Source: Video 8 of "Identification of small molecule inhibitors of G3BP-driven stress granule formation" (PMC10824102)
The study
The authors designed small molecules, G3Ia and G3Ib, to bind a pocket in the NTF2L domain of the RNA-binding protein G3BP1, and test what they do to stress granules (cytoplasmic assemblies of RNA and protein) in cultured cells. The mirror-image compounds G3Ia′ and G3Ib′ were made as negative controls.

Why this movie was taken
It tests compounds added during heat stress, rather than before it. Live human U2OS cells stably express G3BP1-GFP (green), a stress granule protein. Four panels, left to right: 50 μM G3Ia, G3Ia′, G3Ib, G3Ib′. Spinning disk confocal, 60× objective, one image per minute. The printed clock runs from -2.0 to 50.0 min; by the methods, zero should be when heating from 37°C to 43°C begins. Compound is added in prewarmed medium at 25 min of heat shock, and the temperature is ramped back down to 37°C at 30 min. No scale bar is visible in the frames supplied.

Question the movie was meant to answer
How is G3BP1-GFP distributed in the cells over time, before and after compound is added, and does this differ between the four compounds?

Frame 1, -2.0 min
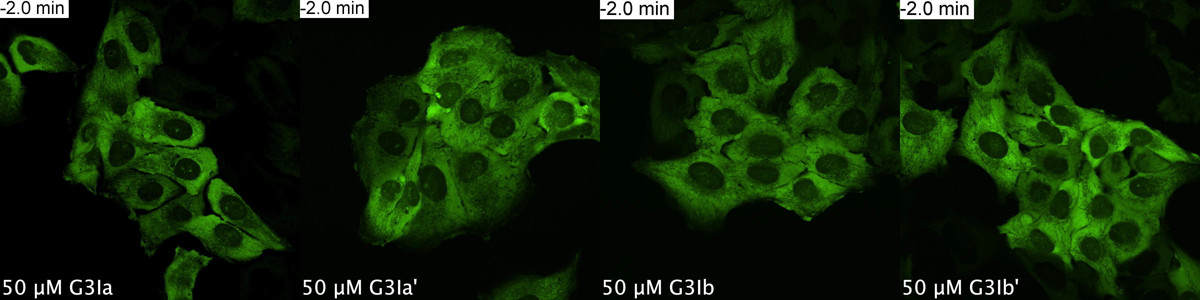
These U2OS cells are unstressed, and their G3BP1-GFP is dispersed: in all four panels it fills the cytoplasm, largely spares the nuclei and forms no stress granules. In the close-up, the cytoplasm is broken only by fine dark threads and spots, probably mitochondria and vesicles that exclude the protein. Brightness differs from cell to cell, probably reflecting expression level and cell thickness, and matters because more G3BP1 generally favours condensation.

From other work, G3BP1 dimerizes through its NTF2L domain, which also carries a pocket that binds short motifs in partners such as Caprin1 and USP10, while its C-terminal regions bind RNA. While ribosomes occupy mRNAs, little bare RNA is available and G3BP1 stays soluble. Heat blocks translation initiation, ribosomes run off, and the exposed mRNA lets G3BP1 crosslink RNA and protein into granules. Caprin1 supports this network; USP10 opposes it.

G3Ia and G3Ib were designed to occupy that pocket; their mirror images should fit poorly, controlling for nonspecific chemical effects. Because compound arrives at 25 min of heating, the test is whether granules already formed still depend on pocket contacts. Cooling begins only five minutes later and can itself dissolve granules, so the controls must set the pace of ordinary recovery. For now, all four groups share the same diffuse baseline.

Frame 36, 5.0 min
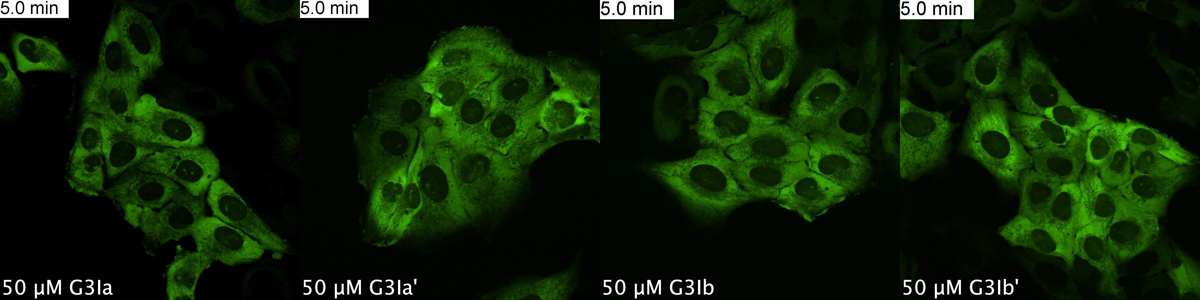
Five minutes into heating, the cells have not yet assembled stress granules: G3BP1-GFP remains dispersed through the cytoplasm and low in the nuclei in all four groups, none of which has received compound. This lag is expected if condensation needs several steps first. The medium must warm, heat must block initiation, and ribosomes already on mRNAs must finish and leave before enough bare RNA accumulates for G3BP1 to crosslink. Ribosome run-off alone typically takes minutes, so translation may already be falling while G3BP1 still looks soluble; this reporter cannot show that earlier step.

In the close-up, the cells' thin margins fade and the nuclei look cleaner by 5 min, which fits a focal shift during warming better than retraction or G3BP1 leaving the nucleus. The cells otherwise keep their positions and contacts, so heat has caused no obvious damage so far.

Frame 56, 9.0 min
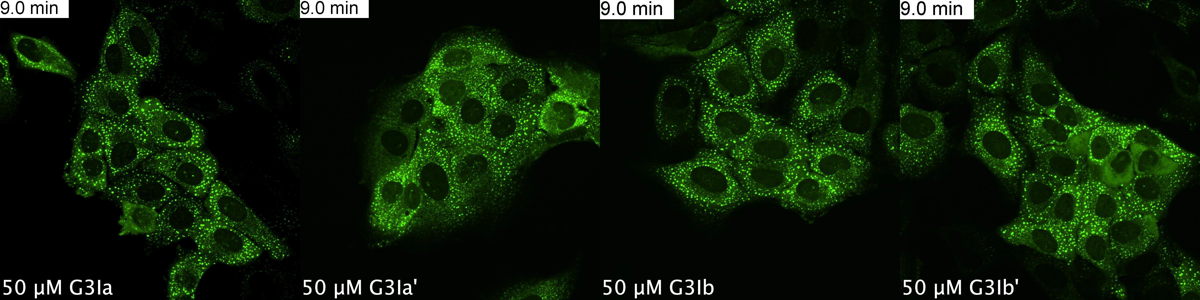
The cells have now crossed the threshold for condensation, and G3BP1 switches from soluble to stress granules within about two minutes. At 6 min it is still dispersed; at 7 min a few cells carry distinct puncta while others turn only grainy; by 8 min most cells are filled with granules. By 9 min the granules are larger and brighter and the cytoplasm between them has darkened, so they are drawing on the soluble pool. Growth and fusion probably both contribute, but one-minute sampling cannot separate them.

This long lag and abrupt onset fit exposed mRNA building up until G3BP1 can crosslink it into a network. Many granules appear throughout each cytoplasm, suggesting many separate nucleation sites.

Neighbours differ by a minute or more, and a few cells stay smooth. Three of these adjoin granular cells in the G3Ib′ group. Two have ordinary dark nuclei, so they look like slower responders; the third, small and rounded, is evenly bright with no dark nucleus, perhaps because the optical plane misses it. Dim cells also form granules, so expression alone does not set the response. No compound is present yet, so differences between groups are background variation.

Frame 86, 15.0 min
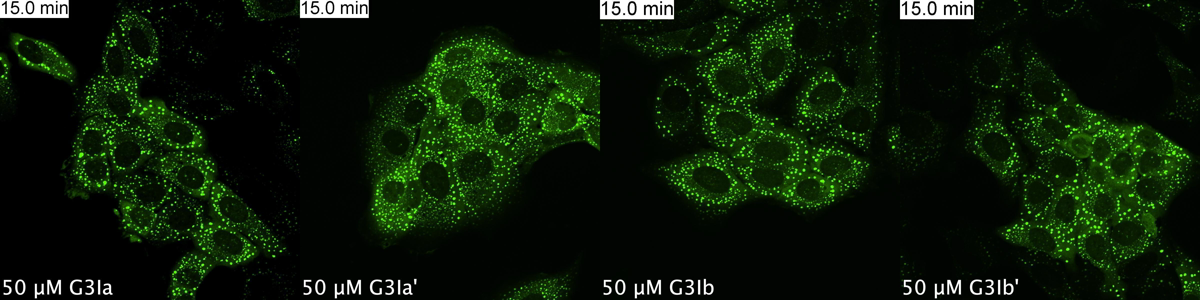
The cells have passed from forming granules to coarsening them. Granule number peaks at about 10 to 11 min in most groups and then falls by roughly a tenth to a fifth, while the remaining G3BP1 granules become larger and brighter, many around the nucleus, with darker cytoplasm between. Most of the change comes by about 12 to 13 min, then slows, as expected once much of the soluble G3BP1 has been recruited. Fusion of liquid-like granules, growth of large ones at the expense of small ones, and continued recruitment of RNA and protein could all contribute; individual fusions cannot be followed at this interval.

Laggards catch up. Smooth G3Ia′ cells fill with granules, so that group's number keeps rising until about 13 min, and two of the three smooth G3Ib′ cells become granular at 10 to 11 min. These had a later onset rather than no response; the third, the small rounded cell, is still smooth at 15 min.

In the close-up, whole cells on one side fade, granules and cytoplasm together, which suggests focal drift, not dissolution, and exaggerates the fall in number in the G3Ib′ group. With no compound yet, all four groups share well-developed granules to be challenged at 25 min.

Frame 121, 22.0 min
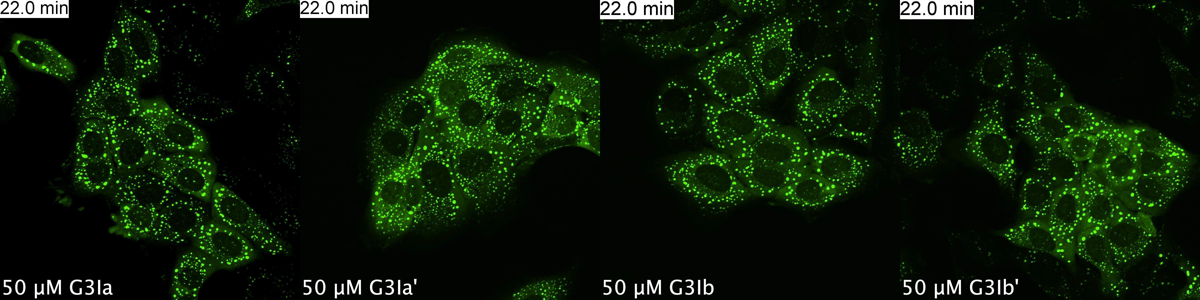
The cells have reached a near-plateau: under continued heat, the share of G3BP1 in stress granules hardly changes in any group, and the cytoplasm between them stays dim. Coarsening continues slowly beneath this, most clearly in the G3Ia′ and G3Ib groups, where granule number falls by about 15% while the survivors brighten. Most of the recruitable G3BP1 was probably condensed already, while translation presumably stays blocked and keeps exposed mRNA available. The last smooth cell I was following in the G3Ib′ group, the small rounded one, forms granules by about 19 min.

A stable appearance need not mean static contents. In heat-shocked zebrafish brain, bleached GFP-G3BP1 granules regained about 30% of their signal within 80 s, and exchange reported in cultured cells is faster [PMC6826007]; this reporter cannot show that turnover. If it holds here, a pocket-binding compound could act on existing granules as molecules leave and rebind.

In the G3Ib′ close-up, a faded cell regains its granules and neighbouring cytoplasm and thin margins brighten, while the central cell keeps its granules. This supports the earlier reading of focal drift, and the added haze should not be taken as dissolution. Before compound arrives, all four groups therefore show no spontaneous dissolution at 43°C, a useful baseline for the 25 min challenge.

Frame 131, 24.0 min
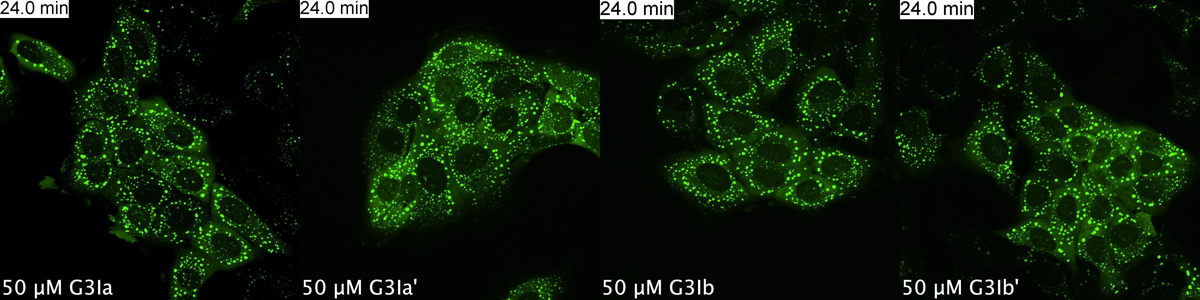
The cells hold the plateau in all four groups: over these two minutes they neither lose stress granules nor form an evident new wave of them, and the cytoplasm between granules gets no brighter overall. Recruitment and release of G3BP1 are therefore probably close to balance while heat continues.

In the close-up of the G3Ia′ group, several of the largest granules, including those beside nuclei, can be recognised from minute to minute and keep their size and rounded form. They last as bodies, whatever exchange goes on inside them, and the round outlines fit liquid-like condensates without proving it. Small brightness changes here come and go and look like focus, not dissolution.

This is the last view before compound is due at 25 min. The G3Ia′ cells carry more diffuse G3BP1 and many small granules, so each group is best compared with its own state now.

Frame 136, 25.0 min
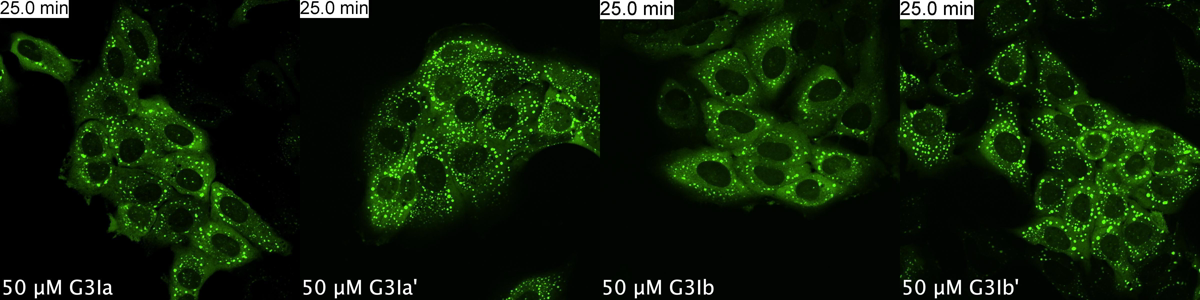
The cells given G3Ia or G3Ib have begun dissolving their stress granules while still at 43°C, and those given the mirror images have not. Within one frame of the scheduled addition, many granules in the two active groups shrink, dim or vanish while the cytoplasm between them brightens, so condensed G3BP1 is probably returning to the soluble pool. Nuclei stay dark, so it remains cytoplasmic. Dissolution is partial: many G3Ia cells keep distinct granules, and G3Ib cells mostly small ones.

G3Ia′ and G3Ib′ cells stay densely granular. In the G3Ib′ close-up, the same granule patterns persist in a slightly displaced field, and the overall brightening fits a focus shift after medium addition rather than dissolution. This argues against ordinary recovery or medium exchange as the cause.

Compound probably enters within a minute and blocks pocket contacts, such as those with Caprin1, as partners unbind, so mature granules still seem to need them. Partner displacement itself is not visible.

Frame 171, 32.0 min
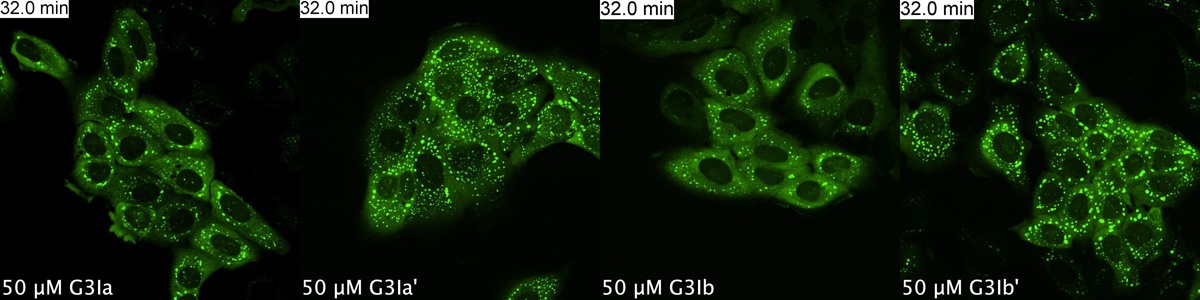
The stress granules in G3Ia and G3Ib cells hold at a partly dissolved state instead of continuing to collapse: nearly all of the loss came in the first minute. The two groups then differ. G3Ib cells stay level until about 30 min, with slow loss of small granules. G3Ia cells also lose small granules, yet the share of G3BP1 in granules creeps back up slightly until 30 min, so the surviving granules are probably regaining material. In the G3Ib close-up, many granules around the nuclei persist from minute to minute in cytoplasm that stays bright.

This fast drop followed by near-stability suggests a new balance: pocket blockade weakens the network, but heat probably keeps mRNA exposed, and RNA–RNA or other protein contacts may hold the rest. Incomplete pocket occupancy, or compound that is briefly more concentrated before it mixes, could look the same.

G3Ia′ and G3Ib′ cells remain densely granular, some with coarser granules. Cooling began at 30 min, yet two minutes later they show no clear dissolution, so ordinary recovery cannot explain the earlier difference. Some margins between G3Ib cells pull apart, perhaps from slight retraction or focus.

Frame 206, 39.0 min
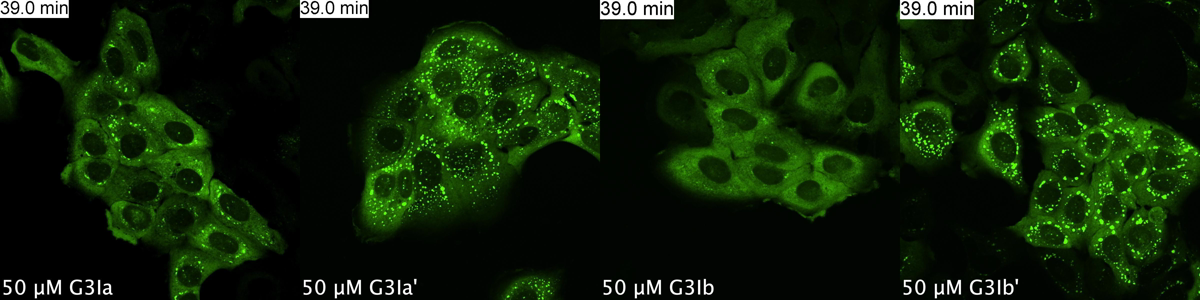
The cells of all four groups respond to cooling, and the G3Ia and G3Ib cells resume dissolving their stress granules from about 32 to 33 min, so their partial state was a pause. G3Ib cells lose nearly half of their remaining granules by about 36 min and are nearly smooth by 39 min. G3Ia cells lag: in the close-up, small granules fade first and the cytoplasm brightens, while larger ones beside nuclei shrink but persist. Tiny nuclear spots remain; they were there before heat, so they probably are not the same kind of assembly.

The timing fits cooling, begun at 30 min, removing support that held the residual network, perhaps as ribosomes re-engage mRNA or heat-favoured contacts weaken. Slow further compound action could contribute; no compound-treated group stays at 43°C to separate them.

Most G3Ia′ and G3Ib′ cells remain clearly granular, but ordinary recovery has begun at much the same time. Two dim G3Ib′ cells dissolve their granules between about 33 and 38 min, and two G3Ia′ cells lose over a third while their cytoplasm brightens. From 30 to 39 min the controls lose about a fifth of their granule-bound G3BP1, against a third in G3Ia and half in G3Ib cells. Pocket blockade therefore seems to hasten recovery, though these cells also started with smaller granules. Some G3Ia cells extend margins, so they remain active.

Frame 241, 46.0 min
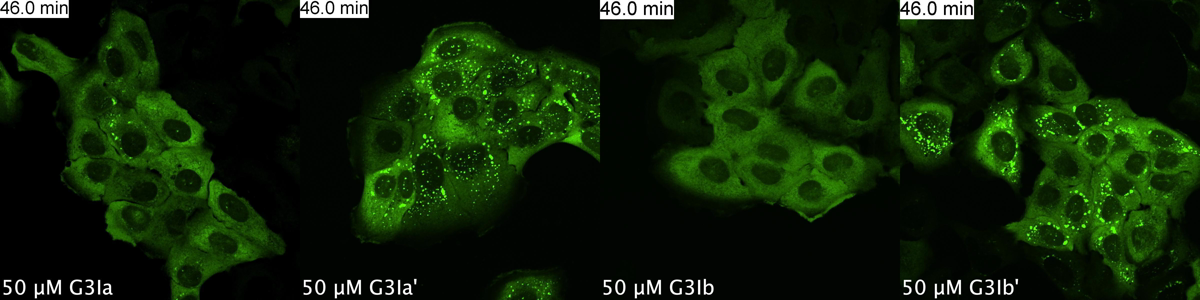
The control cells now clear their stress granules in growing numbers, continuing the recovery that a few of them began within eight minutes of cooling; they trail the G3Ia and G3Ib groups in finishing rather than in starting. Clearance proceeds cell by cell. In the G3Ib′ close-up, one cell loses its perinuclear granules between about 40 and 43 min and its neighbour follows by 46 min, while adjoining cells keep large granules. Within a dissolving cell, granules shrink and fade together over several minutes and the cytoplasm becomes smooth, suggesting a cell-wide condition, probably renewed translation covering mRNA. From other work, recovery from heat also involves ubiquitinated G3BP1 being extracted from granules by the ATPase VCP [PMC13036192], so that machinery could equally set the pace. Differing heat sensitivity or G3BP1 level could set each cell's timing; the dim G3Ib′ cells cleared first, which would fit a lower level.

Two G3Ia′ cells also turn nearly smooth, completing the early recovery seen at 39 min, while most of that group stays granular. G3Ia cells have nearly finished, with only scattered granules beside nuclei, and G3Ib cells stay diffuse with no sign of reassembly. Active compounds thus put cells ahead on the route to the soluble state, though cooling now contributes in every group.

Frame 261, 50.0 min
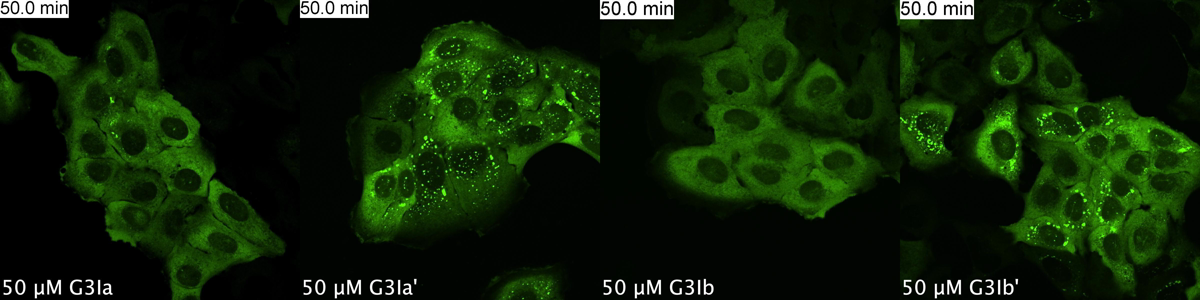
The control cells continue their slow, uneven recovery, and 20 minutes after cooling began many still hold stress granules. In the G3Ib′ close-up, the bright cell's granules become smaller and fainter while its cytoplasm turns smoother, its neighbours keep large perinuclear granules that shrink only slightly, and the two cells that had already cleared stay clear. Dissolution in the bright cell is gradual and still incomplete, so a cell-wide trigger need not act as an abrupt switch. Large granules may simply take longer to lose their RNA and protein. Most G3Ia′ cells also remain granular, though two are now almost smooth.

G3Ia cells are almost entirely diffuse, with a few remnants beside nuclei, and G3Ib cells stay smooth. Their G3BP1 again resembles the unstressed distribution, but whether translation has resumed is not shown. Overall, mature granules appear to need pocket contacts: the active compounds, not their mirror images, caused rapid partial loss under heat, and that head start was followed by earlier clearance on cooling, faster with G3Ib.

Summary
G3BP1 stays soluble while ribosomes occupy mRNA. From other work, heat blocks initiation, and the exposed mRNA lets G3BP1, dimerized through NTF2L, build a network with RNA and partners. Here G3BP1-GFP was diffuse in the cytoplasm of all four groups at -2 min and still at 6 min. It condensed abruptly, first in a few cells at 7 min and in most by 8 to 9 min; granules coarsened quickly until about 13 to 15 min and the condensed share then held a plateau through 24 min. At 25 min, still under heat, granules in G3Ia and G3Ib cells partly dissolved within one frame while their cytoplasm brightened; loss then stopped, with slight regrowth in G3Ia cells, until after cooling began at 30 min. G3Ib cells were nearly smooth by 39 min and G3Ia cells almost so by 50 min. Cells given the mirror images stayed granular under heat. Their recovery also began about three minutes into cooling, with the first cells clear by 37 to 38 min, but it spread cell by cell and many still held granules at 50 min. Blocked pocket contacts probably weakened the network, and cooling probably removed the remaining support.

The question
The movie answers this clearly for distribution. Before compound, all groups go from diffuse (-2 min) to granular (15 and 24 min). At 25 to 29 min, before cooling, only G3Ia and G3Ib cells lose granules markedly, so the active compounds differ from their mirror images. At 39 min G3Ib cells are nearly diffuse, G3Ia cells keep some granules, and most control cells remain granular, though a few have cleared; at 50 min both active groups are essentially diffuse while controls are mixed. It answers only partly whether compound alone would clear granules completely, because cooling follows after five minutes. One field per compound leaves the G3Ib-over-G3Ia ranking tentative, and pocket binding itself is not visible.

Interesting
First, granule loss has two phases, a fast drop at 25 min and a second decline after cooling. In the companion arsenite movie, which has no cooling step, both active compounds likewise cause a fast drop to a residue that then persists. Part of the network may rest on RNA–RNA or other contacts independent of the pocket. I am confident of the phases, less of the cause. Holding treated cells at 43°C, with a dose series, would separate a true residue from incomplete occupancy.

Second, control cells recover asynchronously: some G3Ib′ cells clear by 38 min, yet at 50 min smooth cells adjoin granular ones. The pattern is clear; timing may reflect when translation restarts, how fast VCP extracts ubiquitinated G3BP1 [PMC13036192], or G3BP1 level. Pairing G3BP1-GFP with a single-mRNA translation reporter and measuring expression per cell would test this.

Third, the last granules in G3Ia cells sit mostly beside nuclei. They may be larger, older or richer in RNA, or the thicker perinuclear cytoplasm may simply show more of them. My confidence is low. Z-stacks tracking each granule's size, with photobleaching recovery and poly(A) RNA staining, could distinguish these.

